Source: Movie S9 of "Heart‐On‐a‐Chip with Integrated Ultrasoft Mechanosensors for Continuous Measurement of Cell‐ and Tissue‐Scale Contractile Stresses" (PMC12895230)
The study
The authors embed neonatal Sprague-Dawley rat ventricular heart muscle cells (with some remaining non-muscle cells) in a fibrin/Geltrex gel, which forms a strip of tissue anchored between two flexible silicone (PDMS) pillars on a chip. They measure forces at tissue scale from pillar deflection and at cell scale from soft embedded beads.

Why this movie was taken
It is part of the drug tests. The tissue was filmed after 30 min at 37°C with 100 µM norepinephrine, a β-adrenergic agonist; a companion movie shows tissue before the drug. Single-panel bright-field view, no fluorescent marker, on an inverted microscope; the methods give a 5x objective. The authors track pillar movement in such videos to calculate force. A small scale label at lower left appears to read 0 to 250 µm. The frame interval, day of culture and fibrin concentration are not stated for this movie, and no clock is printed.

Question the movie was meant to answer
What contractile activity, if any, does the tissue show after norepinephrine, in rate, regularity and size of movement, and does the pillar move?

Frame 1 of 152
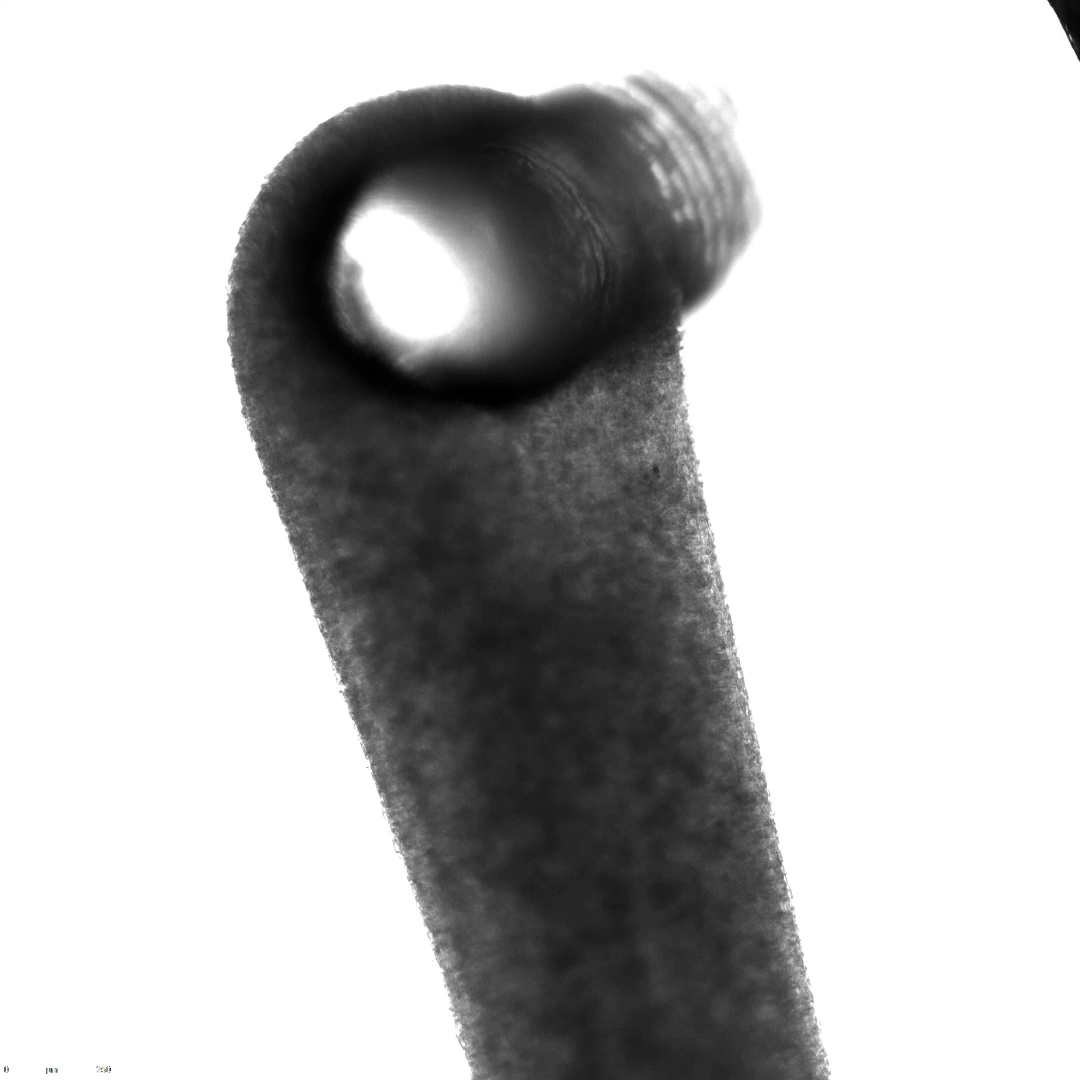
Heart muscle cells from newborn rats, together with some remaining non-muscle cells, have formed a strip of tissue that loops around one flexible silicone pillar; the second anchor lies out of view. In such tissues, an action potential spreads between coupled myocytes through gap junctions, calcium enters and triggers further release from the sarcoplasmic reticulum, and sarcomeres shorten. The matrix and cell junctions carry that pull to the pillar, whose elastic bending reports force and helps re-stretch the tissue as it relaxes.

Norepinephrine has already acted for 30 minutes. From other work, β-adrenergic signalling through cAMP and protein kinase A increases calcium cycling and speeds relaxation, so faster, stronger beats would be expected. At 100 µM, though, receptor desensitization or calcium overload could blunt or disrupt that response.

The tissue is now compact and continuous: its flanks run nearly straight from the pillar, it wraps closely around the post, and it transmits little light through its dense centre. This suggests that cells have remodelled the gel under sustained tension, which is separate from beating. The pillar's oblique appearance may reflect bending under that load, but viewing geometry could also contribute. One frame cannot show whether the muscle is contracting or relaxed, so this pillar position is only a provisional reference.

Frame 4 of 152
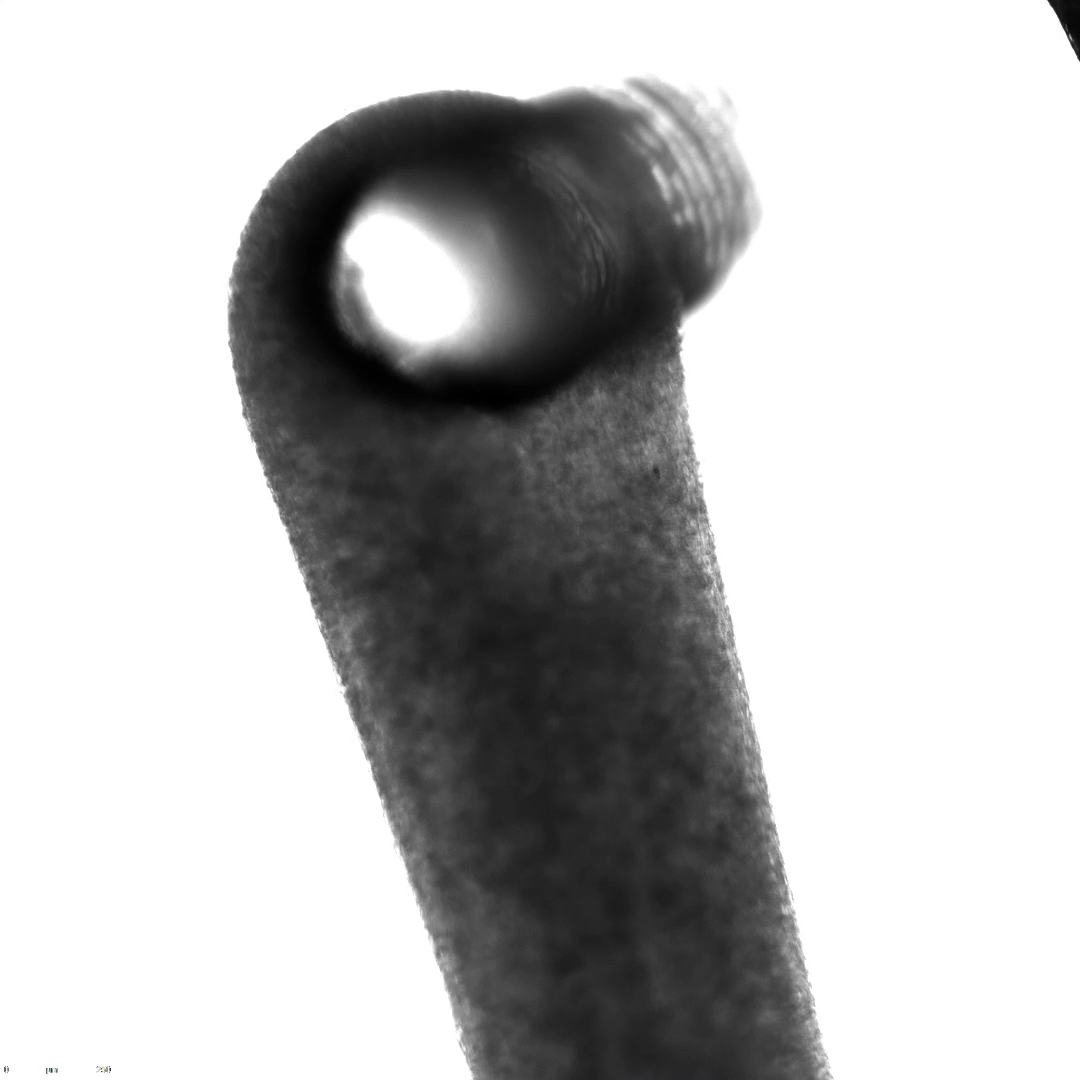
The muscle strip appears to be starting a contraction. It stays almost still over the first three frames, then the cap of tissue around the pillar shifts slightly along the strip's long axis, toward the out-of-view anchor. The pillar moves a little with it, so the tissue is passing its pull to the post. Fine tissue texture and the pillar ridges also smear along that axis, as expected if they move during the exposure, while a separate dark structure at the field's edge stays put, arguing against a stage jolt.

Quiet followed by an abrupt pull fits a triggered twitch better than slow gel compaction. The cause is probably an action potential spreading through coupled myocytes, with released calcium letting myosin engage actin in many cells nearly together. The opening frames therefore probably show the pillar between beats. One onset cannot yet reveal rate, full amplitude or any norepinephrine effect.

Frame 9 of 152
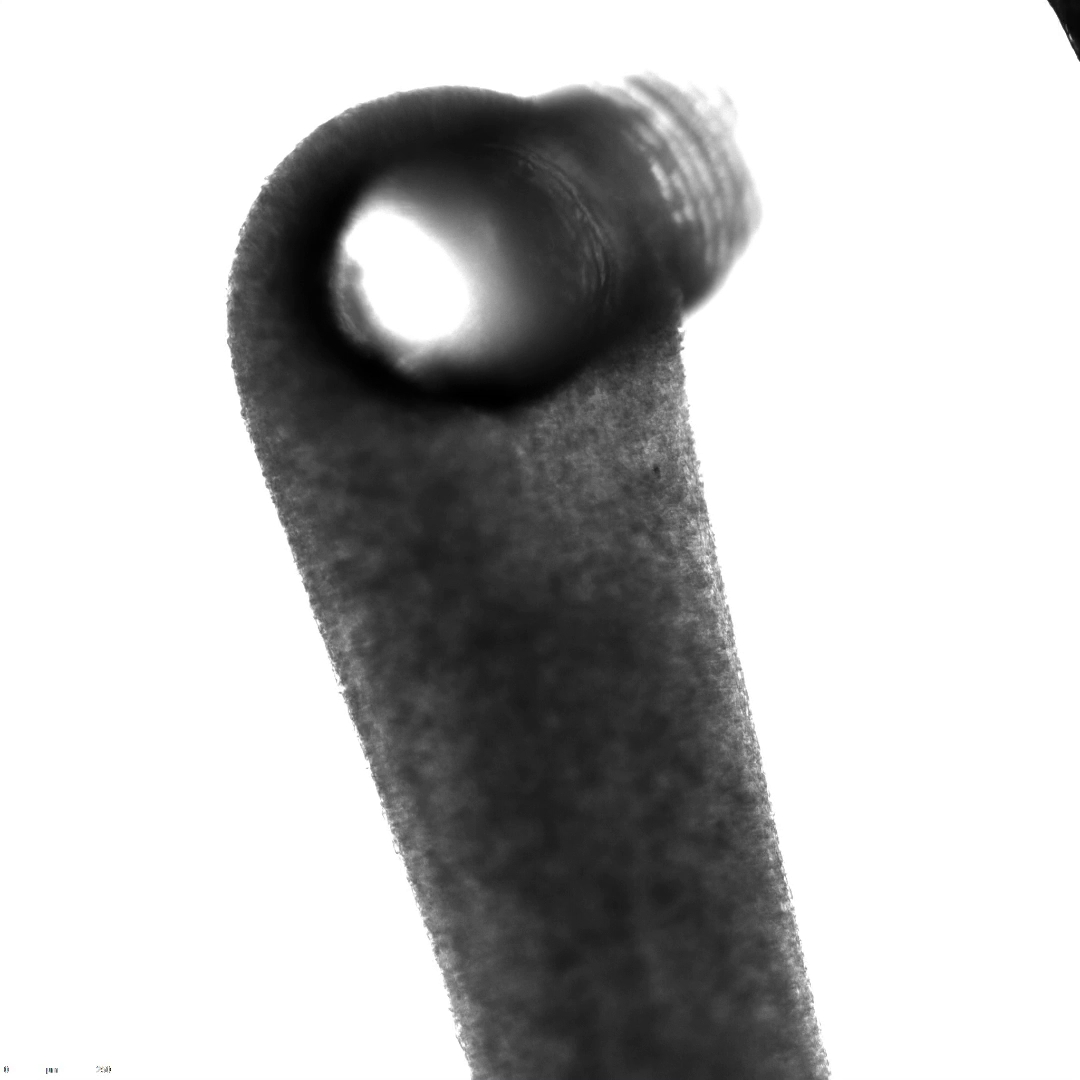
The heart muscle strip completes one full twitch and relaxes. The pull that had begun carries the tissue cap and pillar further toward the out-of-view anchor within about one frame. They stay near that position for two frames or so, then move back over the next two, until the cap sits slightly beyond where it was at the onset. This confirms that the earlier small shift was the start of a beat.

The pillar and surrounding muscle reach similar peak displacements, so the tissue transmits its force with little obvious slip, and peak travel is about 30–35 µm if the scale label is read correctly. Underneath, myocytes are probably pumping calcium back into the sarcoplasmic reticulum and expelling some through sodium–calcium exchange. Cross-bridges then detach, and the bent pillar's recoil helps re-lengthen the strip. Norepinephrine could speed this step through phospholamban phosphorylation, but one beat without a known frame interval or baseline cannot show that. The muscle remains excitable and able to relax after drug exposure.

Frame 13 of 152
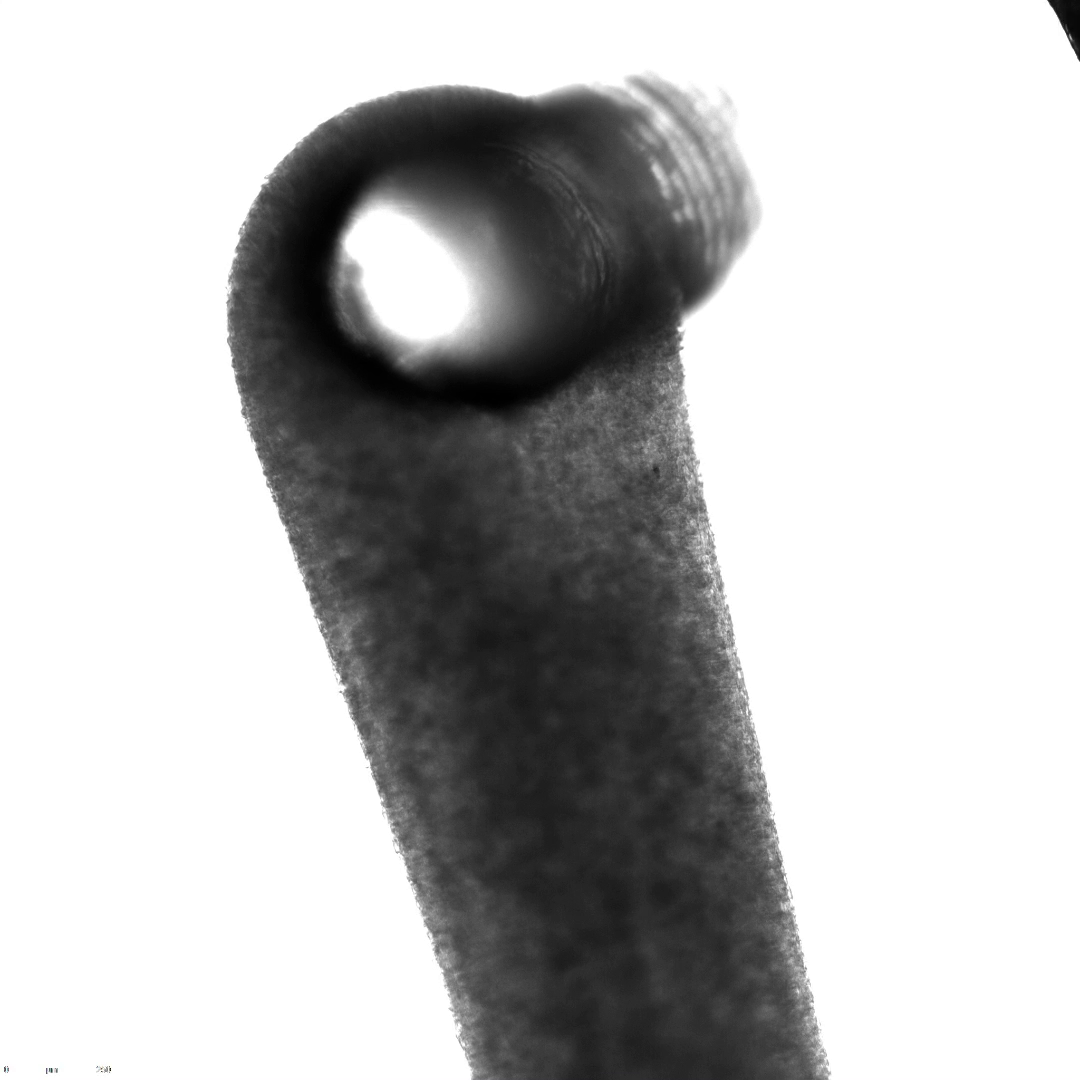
The heart muscle strip is resting between beats. After the twitch, the tissue cap and pillar recoil by at most a few micrometres more, close to the limit of what can be resolved, and then hold still. Most of the relaxation was therefore already over, leaving at most a short slow tail, probably from the last cross-bridges detaching and the gel and pillar settling viscoelastically.

Calcium in the myocytes is probably near its diastolic level, with sarcoplasmic reticulum stores refilled or refilling and ion channels recovering for the next action potential. The pillar remains tilted at rest, so any bending in that posture would reflect sustained tissue tension rather than the beat.

The muscle shows no second pull or visible twitching in this pause. That argues against tetanic fusion of beats or gross fibrillation-like activity here, although small local calcium events would be invisible in bright field. Rate and regularity still await the next beat.

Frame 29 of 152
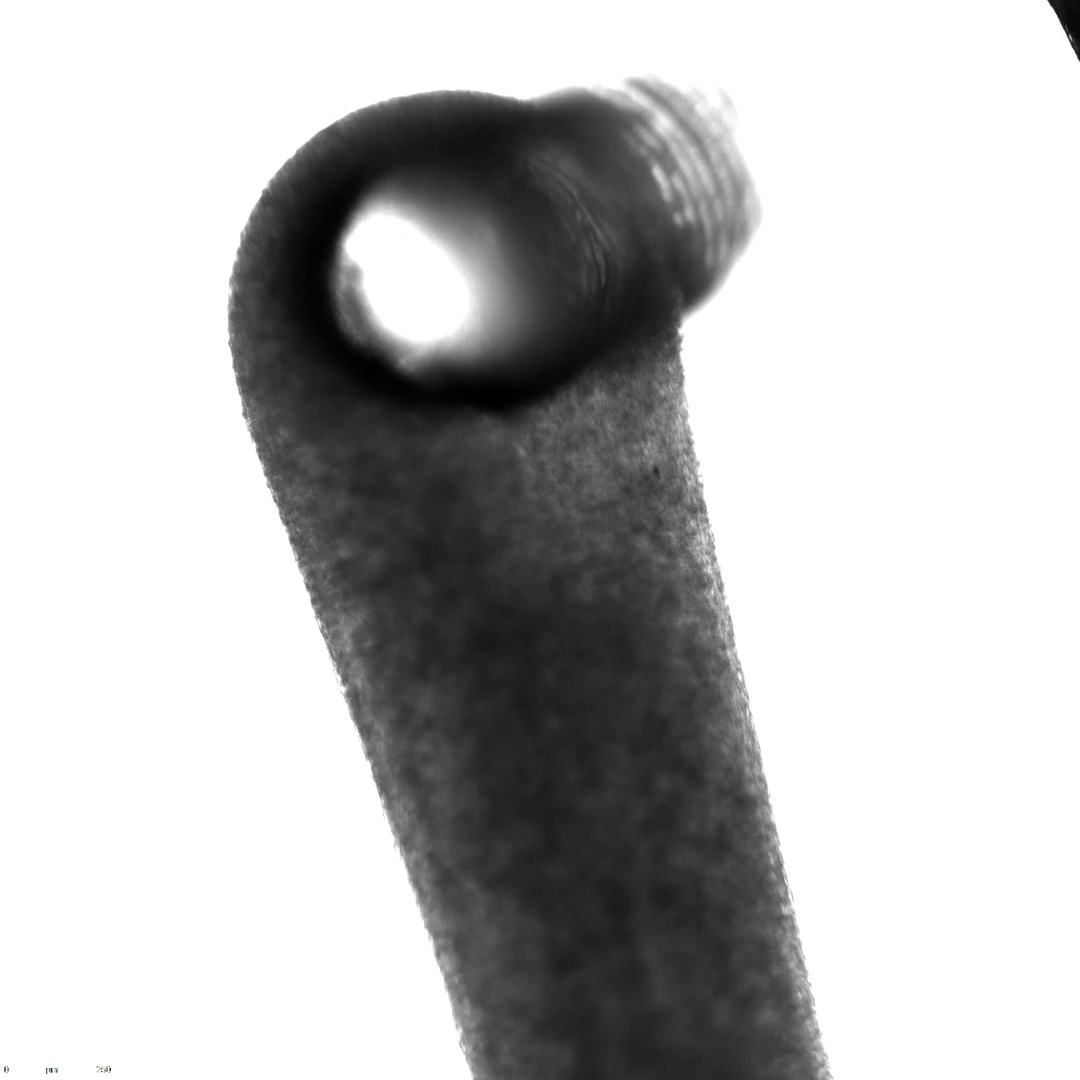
The heart muscle strip stays relaxed through most of this interval, then pulls again. The tissue cap and pillar hold their resting position until frame 28. By the current frame the cap has shifted roughly 12 µm toward the out-of-view anchor, well short of the first beat's peak, while the pillar's opening has followed by only about 5 µm. Muscle farther down the strip is already well into its pull, so shortening takes up the tissue before the post yields. The cap's fine texture and the pillar ridges blur along the same axis, so the muscle is probably caught mid-shortening rather than at full contraction.

This looks like the onset seen at frame 4, giving a first beat-to-beat interval of about 25 frames, of which contraction and fast relaxation took only about five or six. The long quiet diastole leaves myocytes ample time to clear calcium and refill their stores before a new action potential, probably spontaneous since no pacing is mentioned, recruits the coupled tissue. One interval cannot establish regularity, and without the frame interval it cannot show whether norepinephrine raised the rate.

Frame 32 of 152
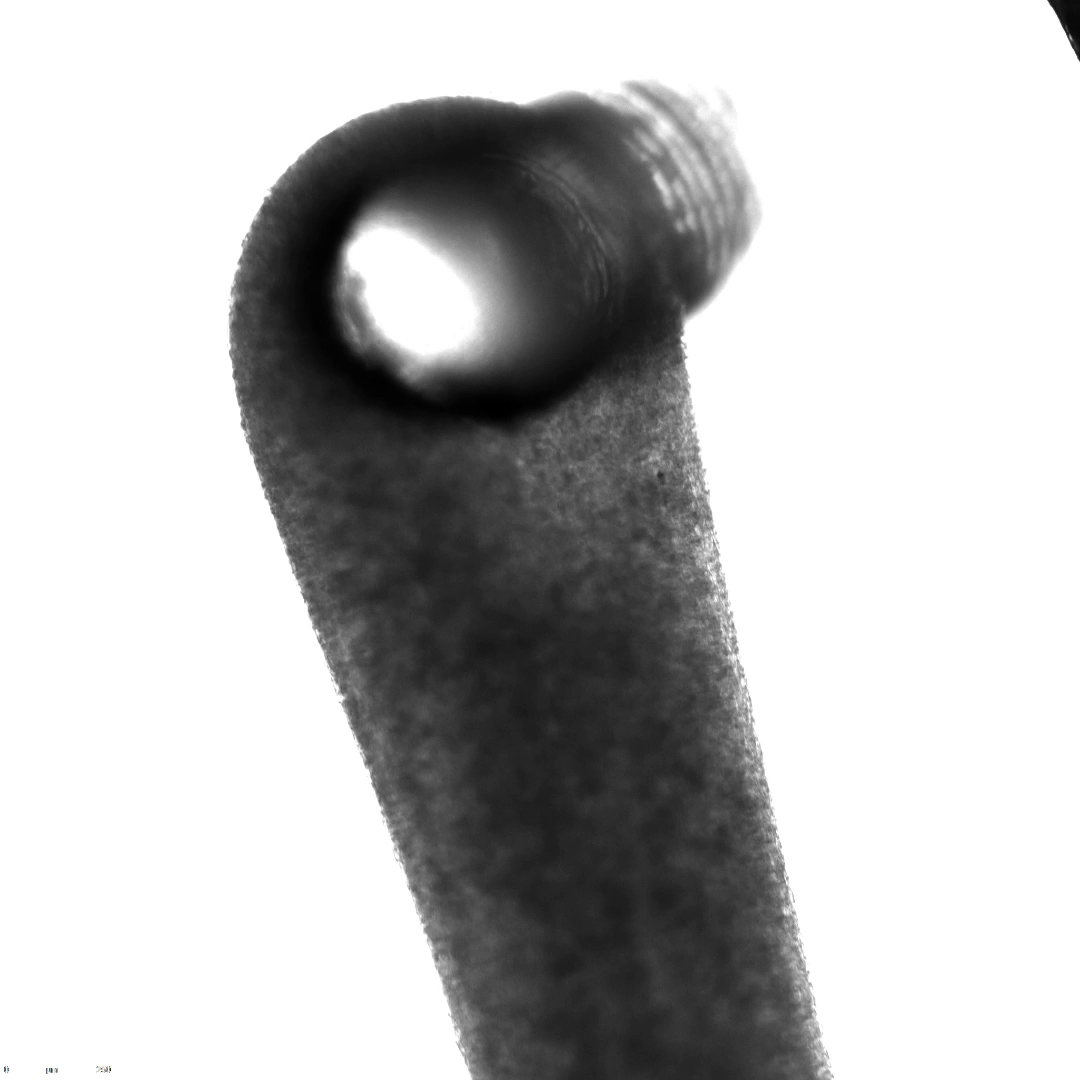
The heart muscle strip completes its second contraction and is still near peak shortening. Within one frame the tissue cap moves roughly another 20 µm toward the out-of-view anchor and the pillar's opening nearly 30 µm, catching up with the cap; by the current frame they have eased back very little, if at all. Adding the onset, total travel is about 30–35 µm, comparable to the first beat, so the smaller shift at frame 29 was indeed mid-upstroke. Tissue texture sharpens again as the movement slows.

The pull is shared along the strip: a dark spot in the muscle below the pillar moves about two-thirds as far as the pillar's opening. Displacement is largest at the post, drops just below it, then declines gently farther along the strip, as shortening of the tissue itself would produce, rather than drift of the whole preparation. The pillar's ridged end also moves less than its opening, consistent with bending.

Fast rise followed by a brief plateau probably reflects myosin cross-bridges balancing the pillar's elastic resistance before calcium is cleared. Two similar beats suggest steady recruitment, but they cannot isolate norepinephrine's effect.

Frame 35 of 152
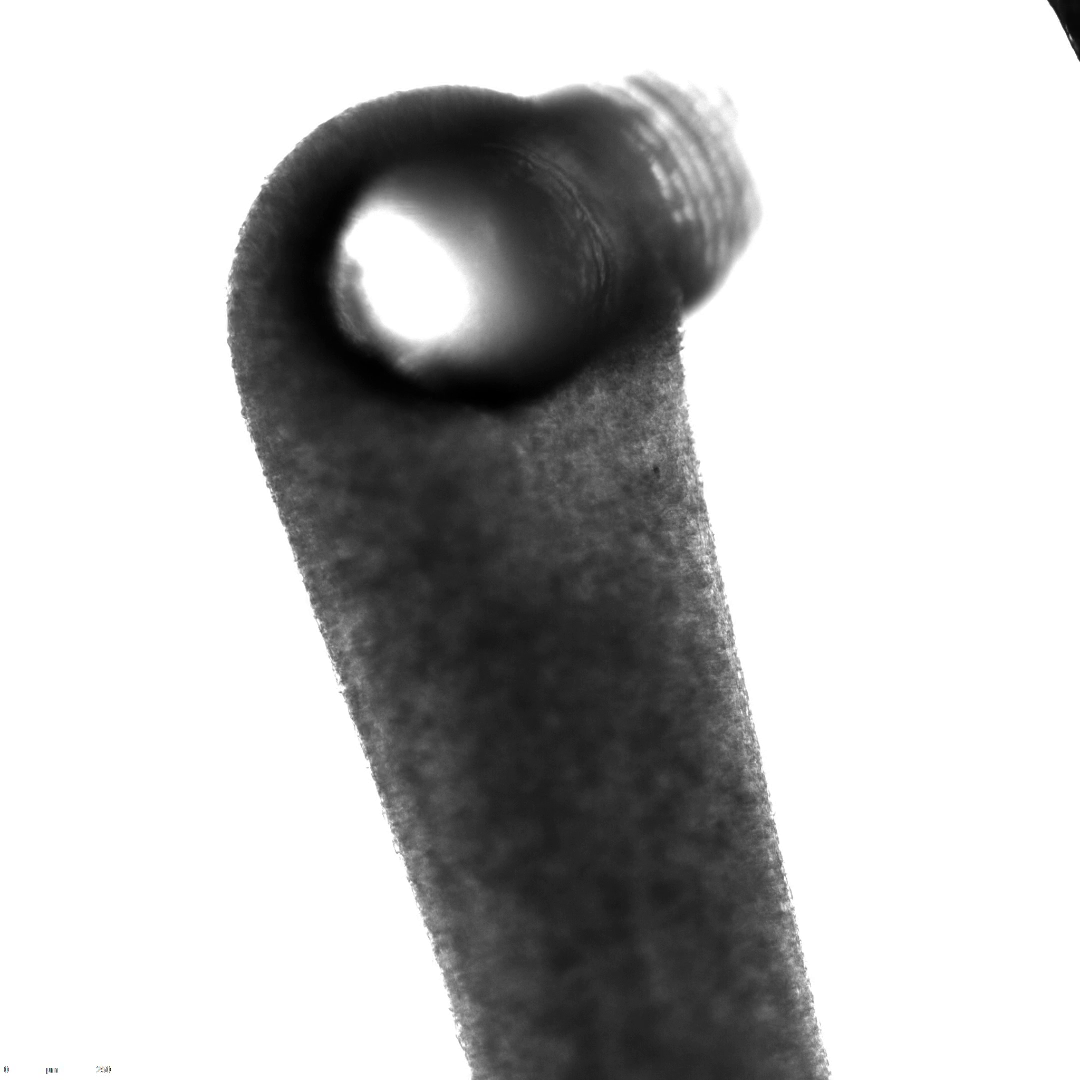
The heart muscle strip relaxes from its second contraction and re-lengthens. The tissue cap and pillar recoil together, away from the out-of-view anchor, by about 30–35 µm, almost all of it over two frames, then hold nearly still by the current frame. The dark spot in the muscle below the pillar travels back less than the pillar's opening, so the strip stretches out along its length rather than drifting as a block.

As in the first beat, rise, peak and recoil together take about five frames, so the twitch has repeated with similar timing and size. The prompt, nearly complete release implies that calcium is falling across the coupled myocytes at close to the same time, probably through sarcoplasmic reticulum uptake and sodium–calcium exchange. Elastic recoil of the pillar and matrix then pulls the muscle back to length. Faster calcium uptake under norepinephrine would fit this, but so would normal relaxation without the drug.

